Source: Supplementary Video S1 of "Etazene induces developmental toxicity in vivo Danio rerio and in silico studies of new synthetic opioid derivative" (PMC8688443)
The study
The authors expose zebrafish (Danio rerio, AB strain) embryos and larvae to the synthetic opioid etazene, with morphine as a reference drug in the embryo toxicity test, and examine development and heart function.

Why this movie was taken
It belongs to the cardiac rhythm test. Larvae at 4 days post fertilization were habituated for 30 min to microscope light and room temperature, kept in etazene solutions for up to 40 min, and the heart region was filmed every 10 min by a camera on the microscope ocular (methods: 30 fps, 12 s per clip). Beats of atrium and ventricle were read from pixel intensity changes over time. This clip is most likely the negative control (no etazene); the supplement labels both heartbeat videos "Video S1", the other being 200 µM etazene after 40 min, so file order decides. Single transmitted-light view of one larva; no fluorescent marker or dye is described. No clock, scale bar or labels in the frames shown.

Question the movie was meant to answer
What are the rate and rhythm of atrial and ventricular contractions in this larva?

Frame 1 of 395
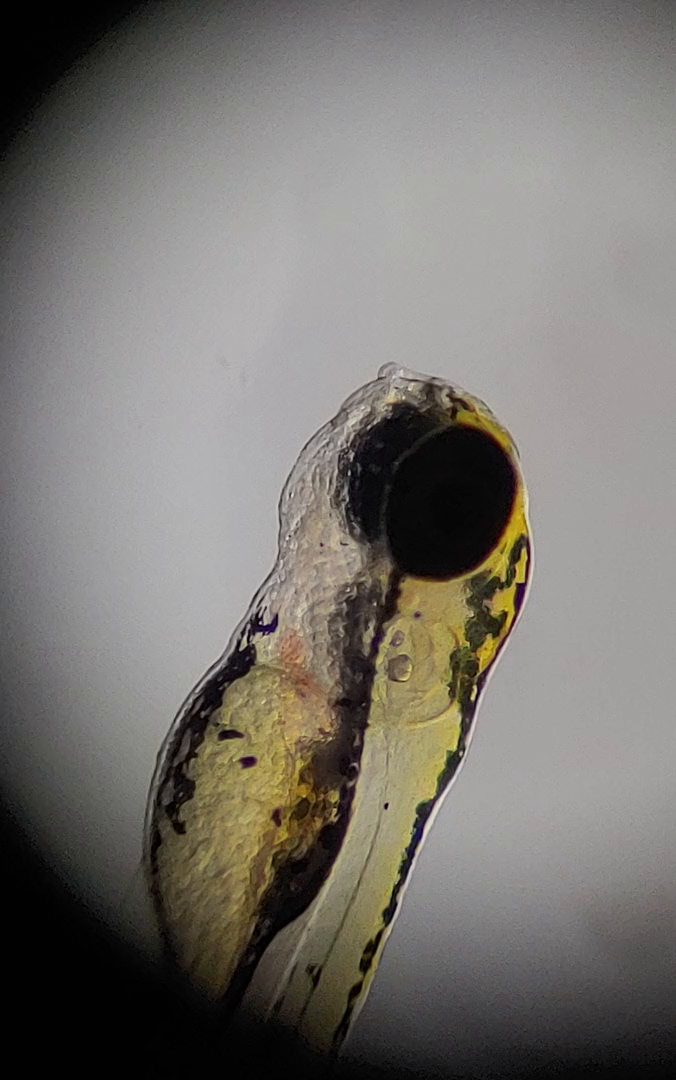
The heart of this 4-day-old zebrafish larva is a two-chambered pump tucked between the jaw and the front of the yolk, where haemoglobin in the blood shows through the unstained tissue as a tinted patch. Venous blood enters the atrium, which fills the ventricle, which ejects through the bulbus arteriosus toward the gills and body. In zebrafish generally, pacemaker cells at the venous inlet start each beat, and slow conduction through the atrioventricular canal makes the ventricle contract just after the atrium, usually at about two to three beats per second at this age.

The test asks whether etazene, an opioid agonist, alters that rate or the one-to-one coupling of the chambers. It could do so through opioid receptors, autonomic input or cardiac ion channels; this clip is probably the untreated baseline.

The larva lies roughly on its side and looks well formed, with a pigmented eye, two otoliths in the ear, a straight notochord and a substantial yolk. The heart contains blood, and no obvious fluid swelling surrounds it, so there is no gross sign of failure. The tinted region extends dorsally along the yolk's front edge, but its chambers cannot be separated confidently, and one frame reveals neither contraction phase nor rhythm.

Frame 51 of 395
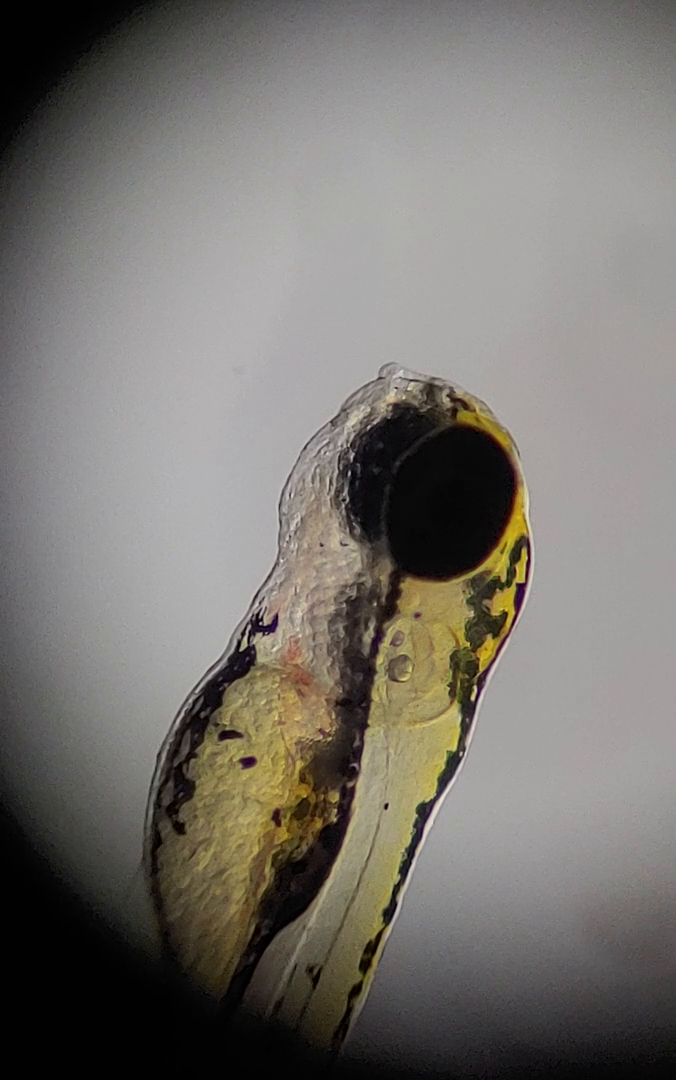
The heart is beating steadily and moving blood between its two chambers, while the eye, ear and notochord stay still, so the change comes from the heart and not from body movement. The haemoglobin tint fills a patch against the front of the yolk; that patch then empties as tint appears further ventral and forward, beside the pigment cells under the heart, before blood returns to the yolk side. This alternation separates the chambers that one frame could not: the yolk-side patch is probably the atrium and the ventral one the ventricle.

The exchange happens four times in about 1.7 s, once every 14 frames or so (0.46 s at the stated 30 fps, about 130 per minute). Each atrial emptying comes with one ventricular filling, so conduction through the atrioventricular canal appears one-to-one here. The interval ends with the atrium refilling.

A fainter tint spreads forward from the ventral chamber toward the jaw about 0.1 s after that chamber is fullest, as expected if the ventricle ejects toward the gills. The tint persisting dorsally along the yolk probably marks venous inflow.

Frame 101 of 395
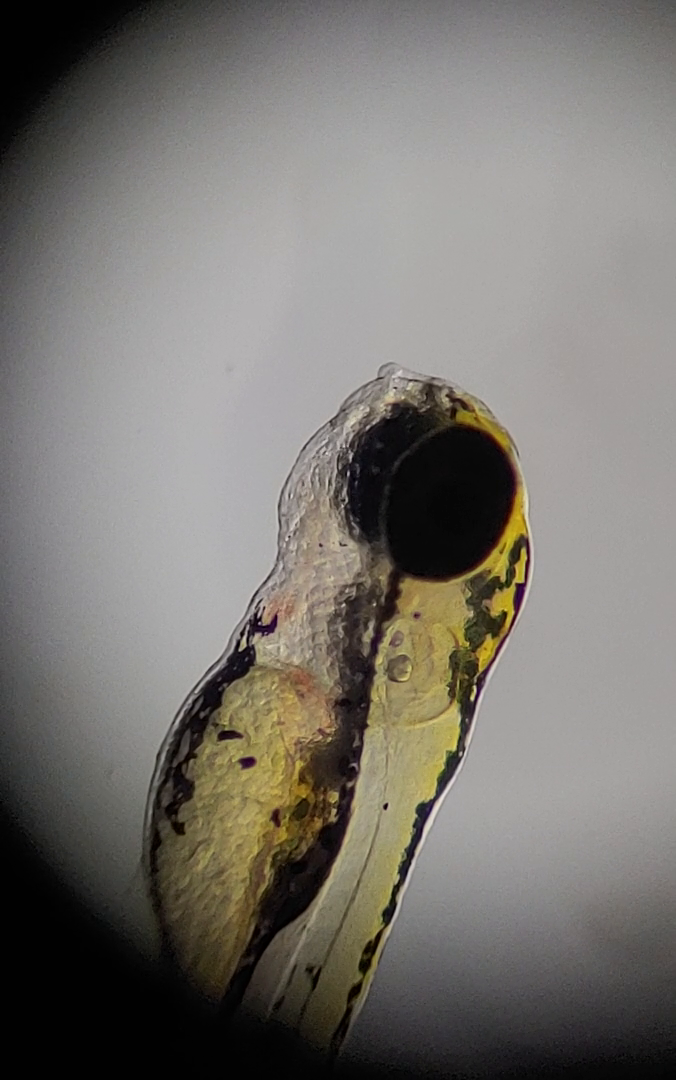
The heart keeps the same beat, and the current moment catches the phase opposite to the start. Blood first refills the probable atrium against the yolk. By the end that patch has nearly emptied and the haemoglobin tint sits forward beside the ventral pigment cells, as expected when atrial contraction has just filled the ventricle. Tint persists where venous blood probably enters along the yolk.

The atrium empties four times and the ventral chamber fills four times, once with each emptying. The beats are again about 14 frames apart (0.46 s at the stated 30 fps, about 130 per minute), with no pause and no missing ventricular filling.

The two chambers share blood briefly twice in each beat: once as the atrium hands over to the ventricle, and again as the atrium refills while the ventricle is still emptying. Moments with tint in both regions are therefore a normal part of this cycle. One-to-one filling means that the pacemaker impulse probably reaches the ventricle on every beat here, although the movie shows blood movement and not the electrical signal.

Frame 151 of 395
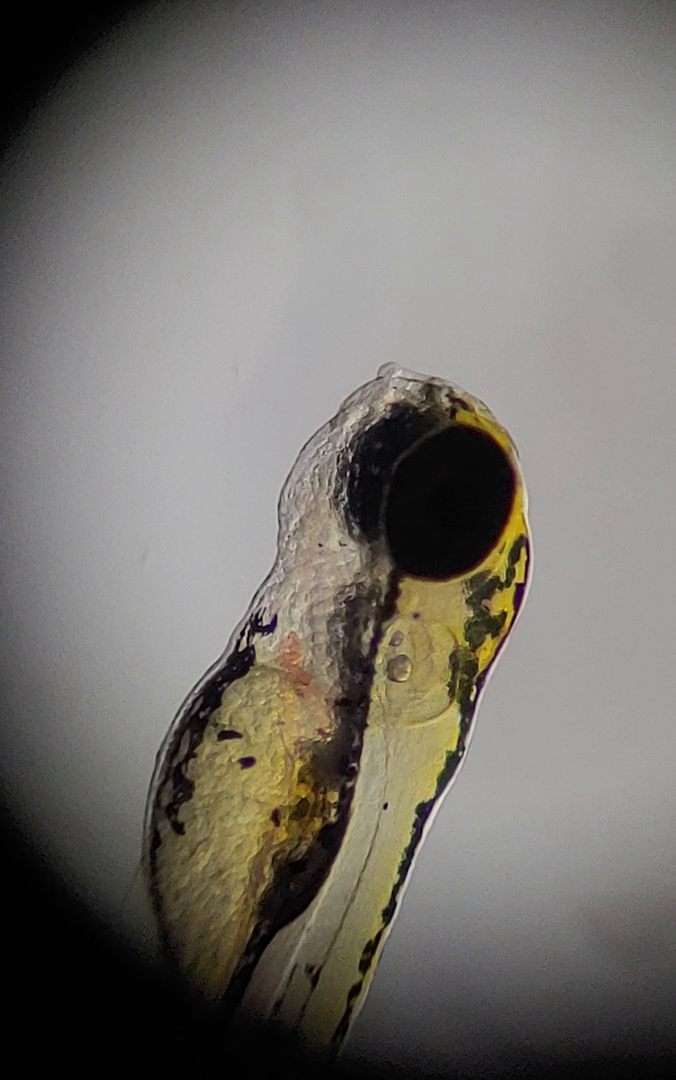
The heart continues its reciprocal pumping, and the blood has moved back: it begins in the ventral chamber, the probable ventricle, and ends in the probable atrium against the yolk. In between, the atrium fills and empties three times, and the ventricle fills once with each emptying. The beats stay about 14 frames apart (0.46 s at the stated 30 fps), so neither the pacemaker rate nor the coupling of the chambers has changed.

The faint states shared by both chambers fall while the ventricle is still losing blood and the atrium is already refilling. Both chambers reach a filling similar to earlier beats, so there is no visible loss of pumping strength.

Tint along the dorsal front edge of the yolk remains in every phase but is slightly stronger as the atrium empties and weaker as it refills. This fits a venous pool that builds up behind the contracting atrium and drains into it when it relaxes, although slight backflow from the atrium could give the same pulse.

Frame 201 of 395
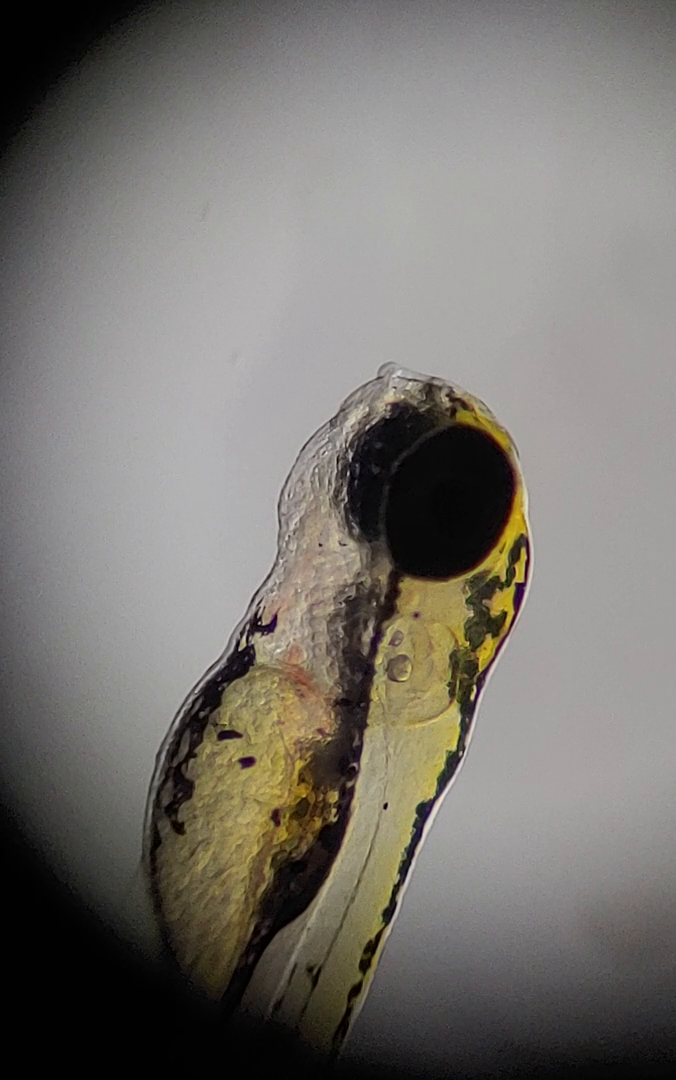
The heart completes four more beats at an unchanged pace, and the blood ends this interval shared between the chambers because the atrium is partway through refilling while the ventricle is partway through ejecting. Each time the probable atrium against the yolk empties, the probable ventricle beside the ventral pigment cells fills. Both reach much the same fullness on every beat, so the fainter ventral states are the ventricle caught partway through filling or ejection, not weak beats.

The emptyings lie just under 14 frames apart, or 2.2 per second (about 130 per minute) at the stated 30 fps. Successive cycles differ by less than one frame, so the pacemaker is firing regularly, without pause or dropped ventricular filling.

As the ventral chamber empties, faint tint advances toward the jaw about 0.1 s after the ventricle is fullest. This forward spread supports ejection toward the bulbus and gills as the main route out of the ventricle, with any return to the atrium at most a smaller part.

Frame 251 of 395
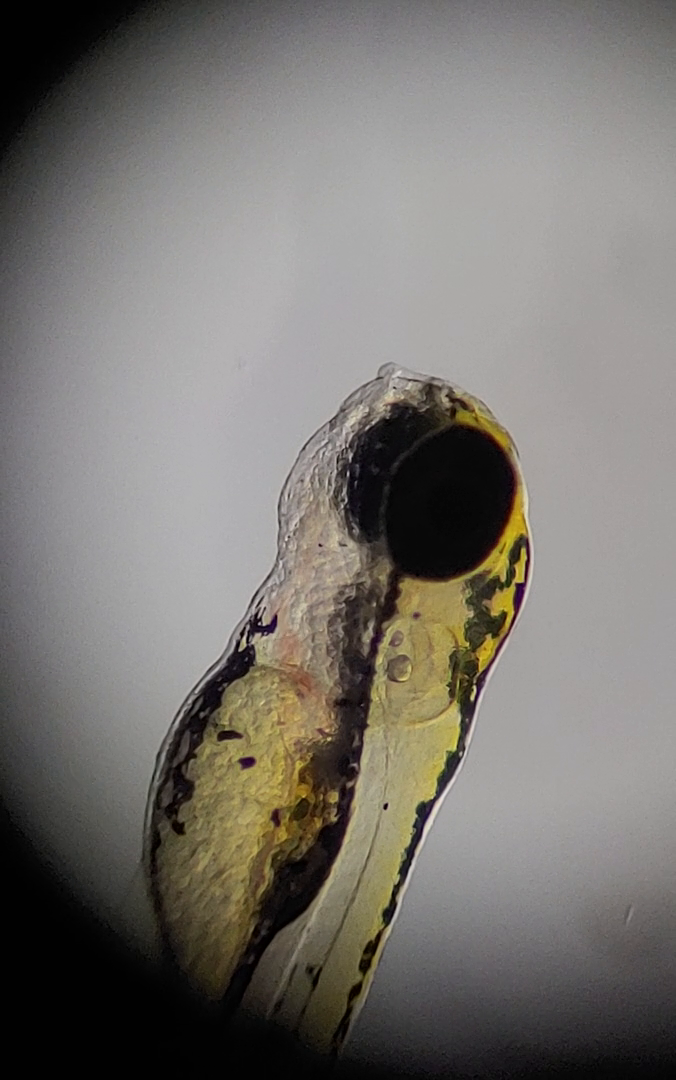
The heart is still cycling blood through its two chambers, and this interval ends as the atrium begins another contraction. From its partly filled state the probable atrium refills, then empties three times, and the probable ventricle beside the ventral pigment cells fills once with each emptying. At the last moment the atrium has just started to fade and the first faint blood is appearing ventrally.

The cycle remains close to 14 frames (0.46 s at the stated 30 fps, about 130 per minute). Two atrial peaks 0.83 s apart would therefore belong to two cycles, not one slow one. No ventricular beat is dropped.

The atrium recovers the same filling on every beat, so there is no visible sign of failing venous return, and tint persists along the inflow path at the yolk's edge. Steady filling at a steady interval also means the ventricle receives a similar load each time.

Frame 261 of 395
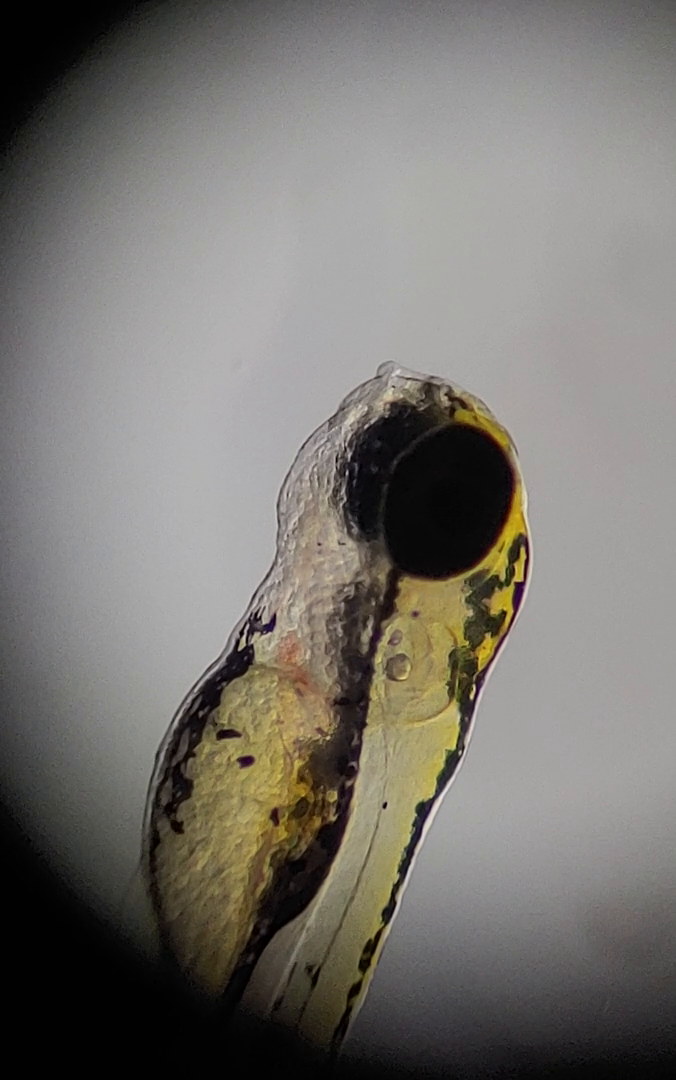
The heart completes most of one beat here, and the moments are close enough (about 0.05 s apart) to follow its order. The probable atrium is already emptying at the start. Within about 0.07 s its tint is nearly gone and the probable ventricle is nearly full, as expected if atrial contraction drives blood through the atrioventricular canal. The ventral tint then fades over roughly 0.1 to 0.2 s as the ventricle ejects, while the atrium refills gradually from the tinted inflow path and ends nearly full. This asymmetry, rapid transfer and slower refilling, strengthens the chamber assignments.

As the ventral chamber fades, a weak tint passes through the tissue just ahead of it, toward the jaw. That supports forward ejection toward the gills, although tint alone cannot exclude some backflow.

The heart has not yet returned to its starting phase after 0.33 s, as expected for the cycle of just under 14 frames (0.46 s) seen so far. This atrial emptying is followed by one ventricular filling, extending the one-to-one coupling.

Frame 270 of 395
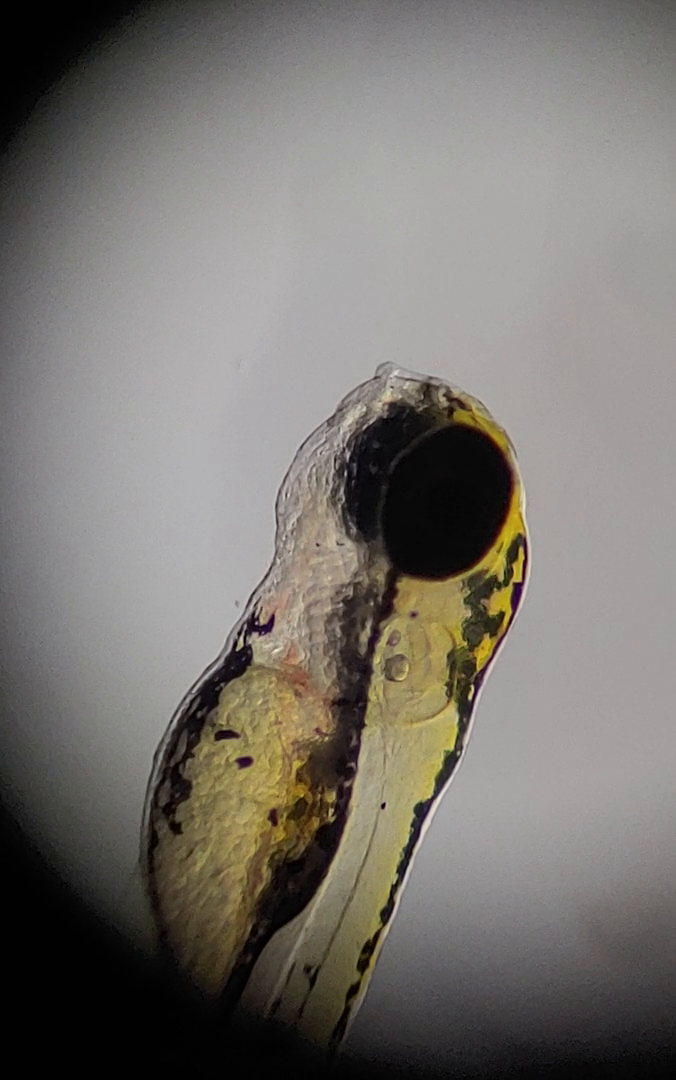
The heart fires its next beat, repeating the order of the last one. The probable atrium tops up for about 0.1 s, then contracts. Its tint is fading as blood first appears beside the ventral pigment cells, and about 0.07 s later the atrium is nearly empty and the probable ventricle is full. Over the next 0.1 s the ventral tint weakens, through ejection toward the bulbus, while faint tint returns to the atrium from the inflow path and a weak tint moves into the tissue ahead of the ventricle.

Matching phases of the two beats, atrial emptying and then ventricular filling, lie 14 frames apart, or 0.47 s at the stated 30 fps. This close view agrees with the pace of the earlier beats, near 130 per minute. Each emptying is again followed by one ventricular filling, so the pacemaker impulse probably still reaches the ventricle every time.

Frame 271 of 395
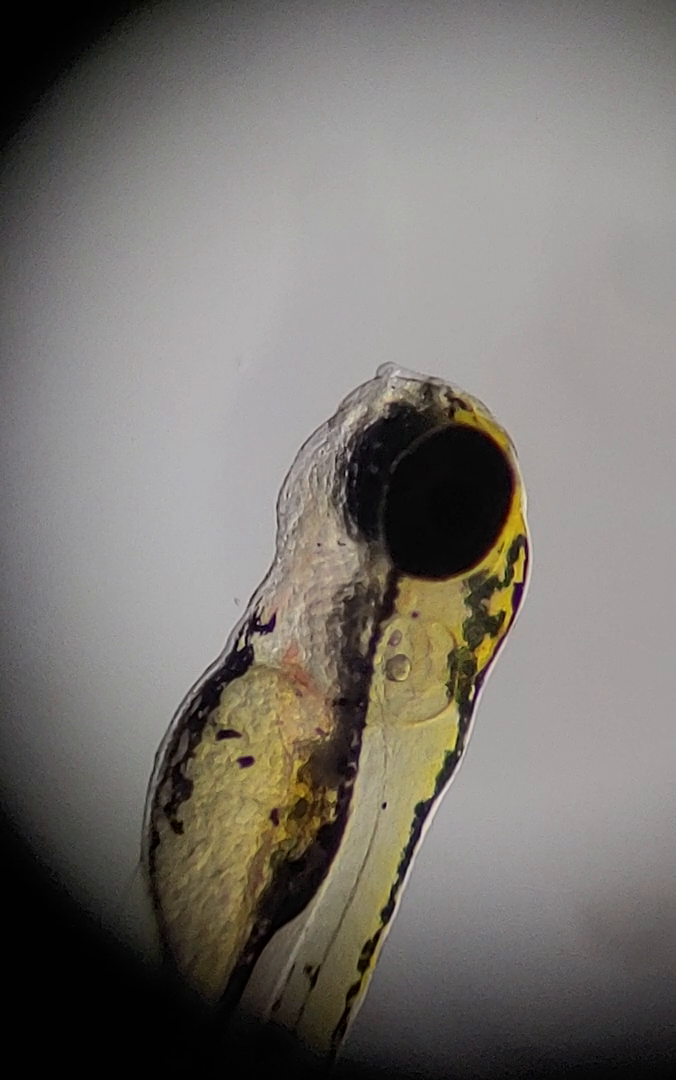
The ventricle is partway through ejection while the atrium refills, and even this single-frame step (about 0.03 s at the stated rate) moves a measurable amount of blood. The haemoglobin tint beside the ventral pigment cells drops by about a quarter of its full swing, leaving the ventricle roughly half empty. The tint of the probable atrium, against the front of the yolk, grows by about a tenth of its swing and stays continuous with the inflow path. The tissue just ahead of the ventricle is tinted at the same time, as expected if the blood leaves forward toward the gills.

The ventricle therefore empties faster than the atrium fills at this point, which fits two separate streams: ejected blood going forward and venous blood arriving from behind. At a cycle of about 0.46 s, this step covers only about 7% of a beat, so it adds nothing on rate, regularity or one-to-one coupling.

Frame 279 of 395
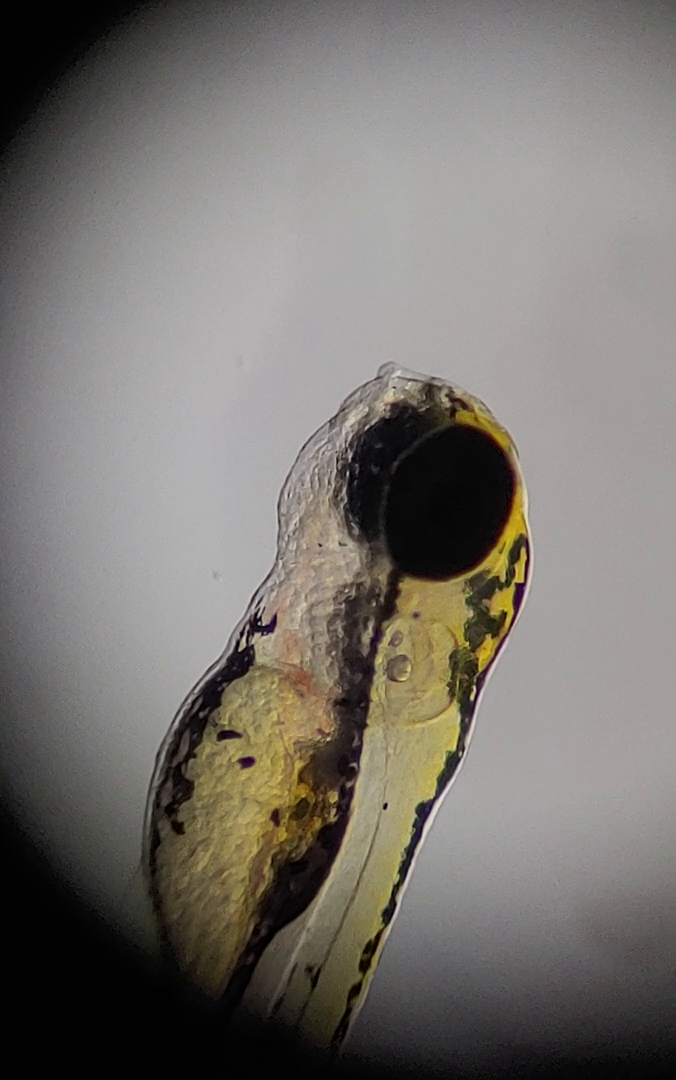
The heart finishes relaxing and starts another beat. From its partly filled state, the probable atrium refills over about 0.1 to 0.15 s, its haemoglobin tint deepening and extending forward from the inflow path along the yolk. It stays full for about another 0.1 s while the probable ventricle carries little tint. Atrial tint then fades in the last step, within about 0.03 s, as blood appears beside the ventral pigment cells. This probably marks the next pacemaker-triggered atrial contraction pushing blood into the relaxed ventricle.

The onset of emptying comes 14 frames after the matching phase of the previous beat. The last two cycles are therefore equal to within a fraction of a frame, at 0.46 to 0.47 s each at the stated 30 fps, and match the pace since the start. The ventricle has only begun to fill, so this beat does not yet test its contraction.

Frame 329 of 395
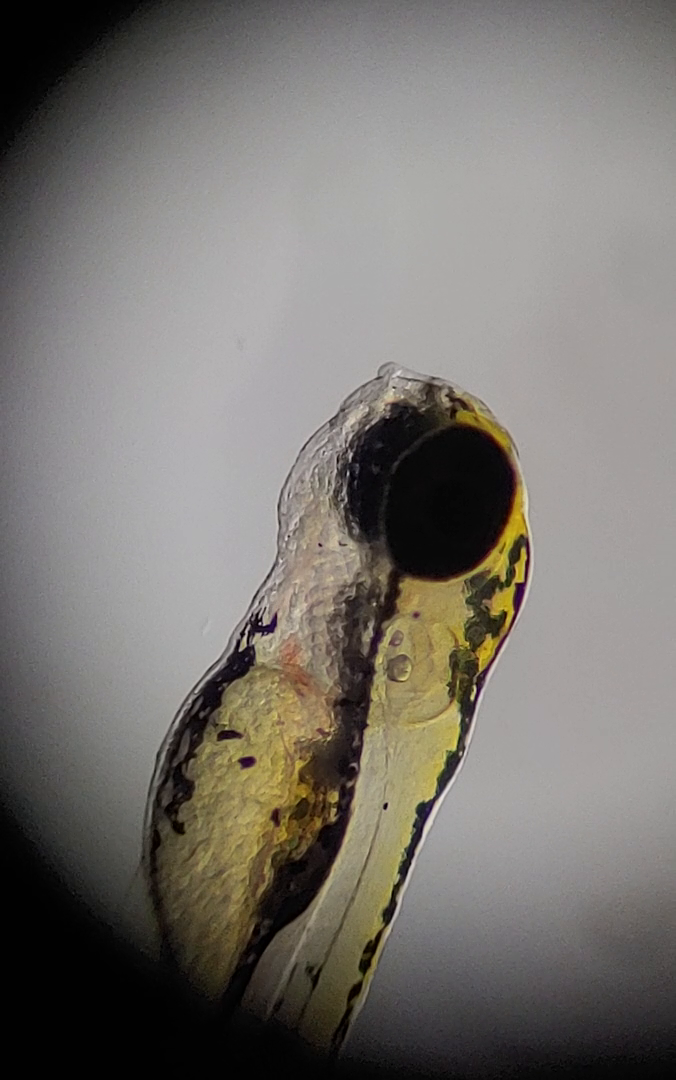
The heart keeps a steady beat through this interval, completing the contraction just begun and three more. The probable atrium empties four times, the probable ventricle fills four times, and each filling goes with one emptying. The interval ends with the atrium well into refilling from the venous side and little tint left ventrally.

The emptyings are 13.6 to 13.9 frames apart, so the cycle is marginally under 14 frames: 0.46 s, or about 130 per minute at the stated 30 fps. This extends regular pacemaker firing over another 1.7 s without a pause or dropped beat, in either chamber.

The ventricle reaches similar fullness on each beat, and faint tint follows in the tissue ahead of it about 0.1 s later each time, so ejection toward the gills appears to continue on every beat and not only the electrical drive to the atrium.

